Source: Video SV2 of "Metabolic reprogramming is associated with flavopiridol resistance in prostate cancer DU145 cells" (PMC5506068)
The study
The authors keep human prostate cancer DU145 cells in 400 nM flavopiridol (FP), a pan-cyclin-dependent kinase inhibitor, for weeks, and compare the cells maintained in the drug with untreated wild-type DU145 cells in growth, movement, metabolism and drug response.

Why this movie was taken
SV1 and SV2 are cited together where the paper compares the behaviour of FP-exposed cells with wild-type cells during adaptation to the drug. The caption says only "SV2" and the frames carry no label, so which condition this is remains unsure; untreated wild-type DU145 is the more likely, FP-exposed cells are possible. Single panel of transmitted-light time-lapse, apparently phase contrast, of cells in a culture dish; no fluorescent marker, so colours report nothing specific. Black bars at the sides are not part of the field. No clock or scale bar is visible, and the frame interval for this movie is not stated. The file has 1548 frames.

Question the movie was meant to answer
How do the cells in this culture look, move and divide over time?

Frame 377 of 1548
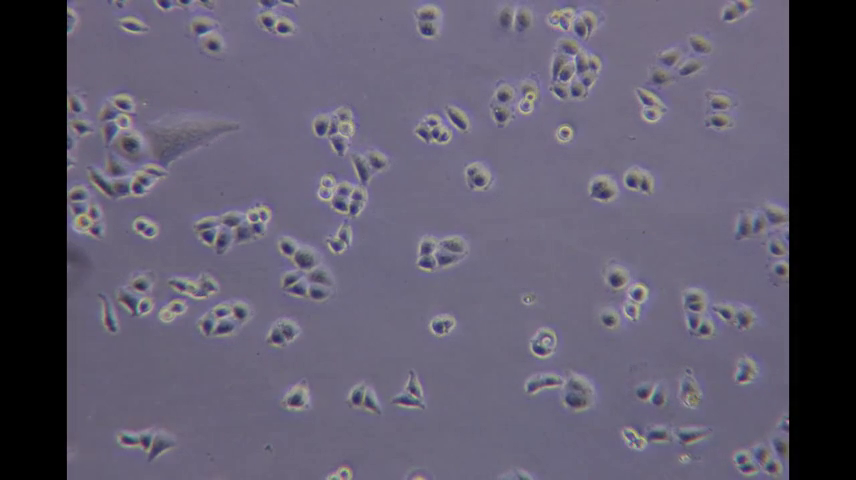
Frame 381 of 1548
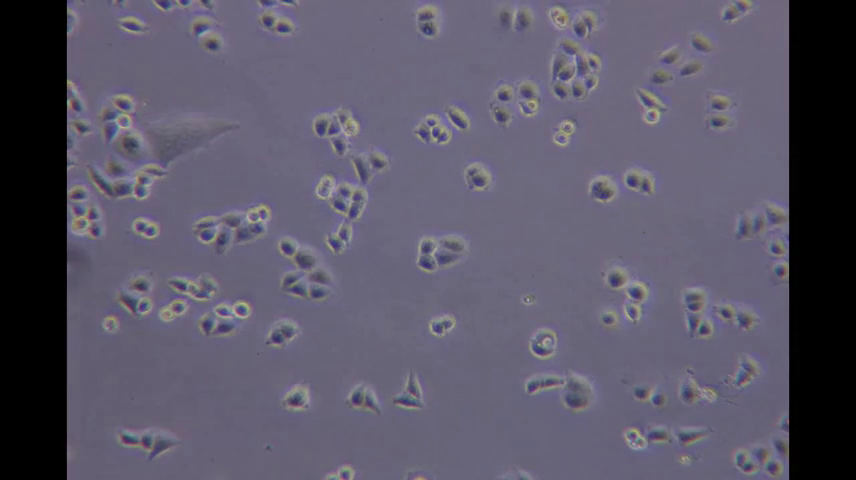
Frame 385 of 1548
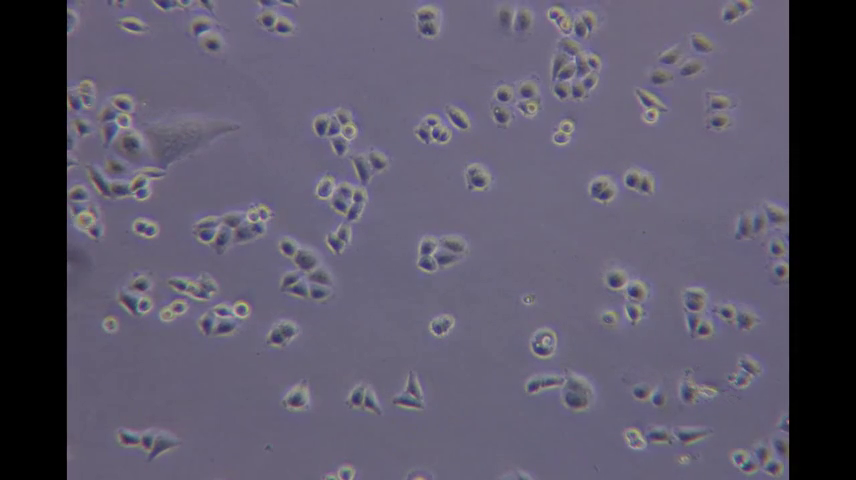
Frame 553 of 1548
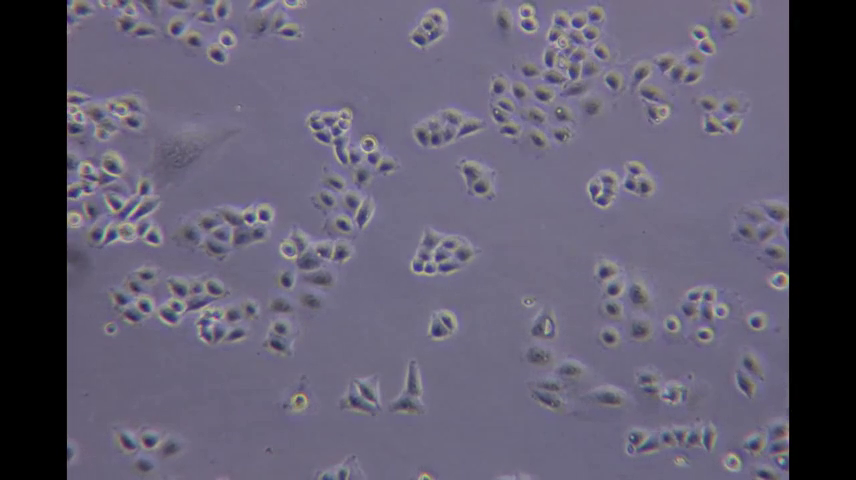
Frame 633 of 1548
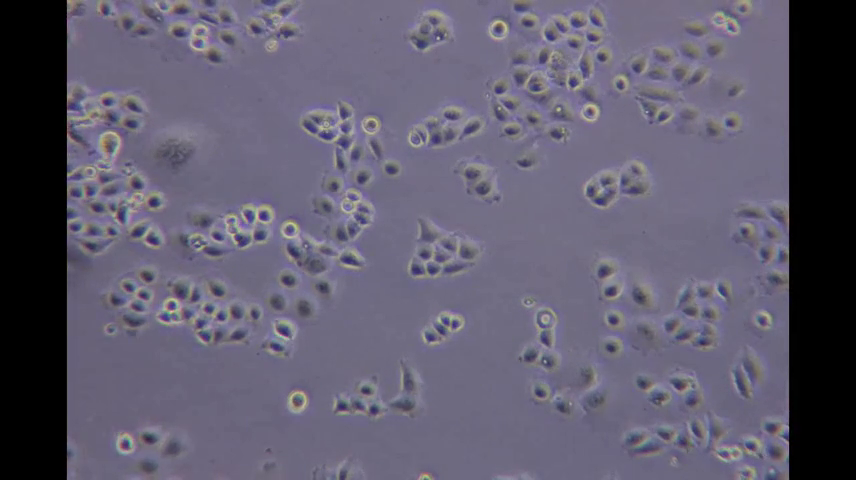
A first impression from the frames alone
Cell with a persistent ring-like inclusion seems to stop dividing after an apparent division attempt. The frames show a sharply outlined ring inside one cell from about 343-353. The host stays round, spreads (486) and rounds again near 618 beside new small cells. After moving to the island edge it rounds, looks briefly double (about 883) and respreads with the ring by 909-927. It then seems to remain one ring-bearing cell to the end, roughly 150 recorded images, while neighbours divide. In other cancer cells, an engulfed cell can block the host's cytokinesis and leave it multinucleate. Inference: the ring is an entotic neighbour or a large vacuole, and it may have spoiled the second division. The first rounding may have been a successful division with the ring going to one daughter.

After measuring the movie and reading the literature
Cell with a large vacuole keeps dividing
A prostate cancer cell with a large bubble-like inclusion did not stop dividing after a failed attempt, as first thought: it divided four times in a row, each time leaving the large inclusion in one of the two daughters.

What cannot be tested comes first: without a nuclear, membrane or fluid marker, this movie cannot say what the ring contains, and it cannot show cause.

The ring itself is real. One sharp inclusion can be followed in one DU145 cell line from about frame 343 to the end. The main claim, that the cell tried to divide near 883, failed and then stayed single, is wrong.

The ring cell completes four of four divisions seen, at about 343, 616, 880 and 1160, spaced about 273, 264 and 280 file frames. The sister from the first division divides at 616 too. The confusing event is the third. Two round bodies at 877-883 settle against each other under one outline until about 946, which in sparse frames looks like refusion. They move apart and a bright border lies between them by 1030-1060. The partner divides at 1138-1144 and the ring cell at 1156-1162, so cytokinesis had succeeded.

The ring begins as a small bright spot in an isolated cell, changes shape and regrows. Two related cells grow similar vacuoles from dots and divide three more times, although one of these divisions was sampled coarsely. In all, seven of seven divisions of vacuole-bearing cells completed, all in one founder's lineage. The large ring lay in one daughter each time, but a small dot in the other daughter after the first division means whole transfer is not proved. A vacuole is the best reading; a grey centre at 838-856 and possible debris uptake leave some room for engulfed material.

Some measurements point the other way. After 1162 the ring cell is not seen to round again in about 384 frames. One related vacuole cell does not divide from 898 to 1285 and another takes about 320 frames, while two nearby cells without a large vacuole divide. The quiet neighbours of the ring cell are imperfect controls, since one has a small dot. Crowding and a recording jump at 1285-1288 also matter. A late slowing is therefore possible, but no block of division is shown.

The passages, Figures 1 and 4 and the supplement text examined do not mention such a cell, and SV1 and SV3 cannot test it. An entosis review reports that engulfed cells can block cytokinesis; giant single vacuoles are known in MCF-10A cells. What remains is a small curiosity in one unlabelled lineage.

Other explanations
1. Engulfed (entotic) neighbour, about 10%. For: crescent-like host body, long-lived ring, grey centre at 838-856. Against: starts as a tiny spot in an isolated cell, swells and collapses, and the same structures grow from dots in 2 related cells. Markers needed; untested.
2. Failed cytokinesis at 883, about 3%. For: two bodies share one outline at 892-946. Against: both products divide again by 1162.
3. Vacuole slows or stops the cycle late, about 20%. For: no rounding of the ring cell from 1162 to 1546; one related vacuole cell undivided from 898 to 1285, another taking about 320 frames while cells without a large vacuole nearby divided. Against: three earlier intervals of 264-280 frames, equal to the sister's; crowding; recording jump at 1285-1288; quiet neighbours, one with only a small dot.
4. Optical artefact or dust, <1%: the ring travels and divides with the cell.

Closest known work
Nearest opened: PMC11542918 (keyword passages): giant single vacuoles formed by a macropinocytosis-like process in detached, actin-disrupted MCF-10A cells, distinct from entotic vacuoles because no cell is inside. Same: one large vacuole in an epithelial cell. Differs: trigger; the retrieved passages report no serial division of such cells. What is left is only one unlabelled DU145 lineage dividing with such an inclusion.
PMC10907354 (opened, keyword passages): entosis review stating that an engulfed cell can block cytokinesis and cause aneuploidy. Same: the first reader's mechanism. Differs: cytokinesis succeeds here.
Not opened, abstracts only: PMC9816111 (entosis-like structures with cytokinesis defects in Pals1 mutants); PMC8836802 (asymmetric lysosome inheritance in human neural stem cells); PMC4329815 (enlarged macropinocytic vacuoles, sometimes lethal).

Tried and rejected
Failed cytokinesis at 883: rejected, both products divide again. Ring swapped between cells: rejected, continuous migration 784-817. Automatic count of rounded cells: returned near zero although such cells are plainly visible, so not used. Automatic dark-body count: jumps with focus and contrast, not used as growth evidence. Ring fits at 529 and 1240: wrong small radius, discarded. Earlier statement that vacuole-bearing cells show no cycle cost: withdrawn, because late intervals are longer.

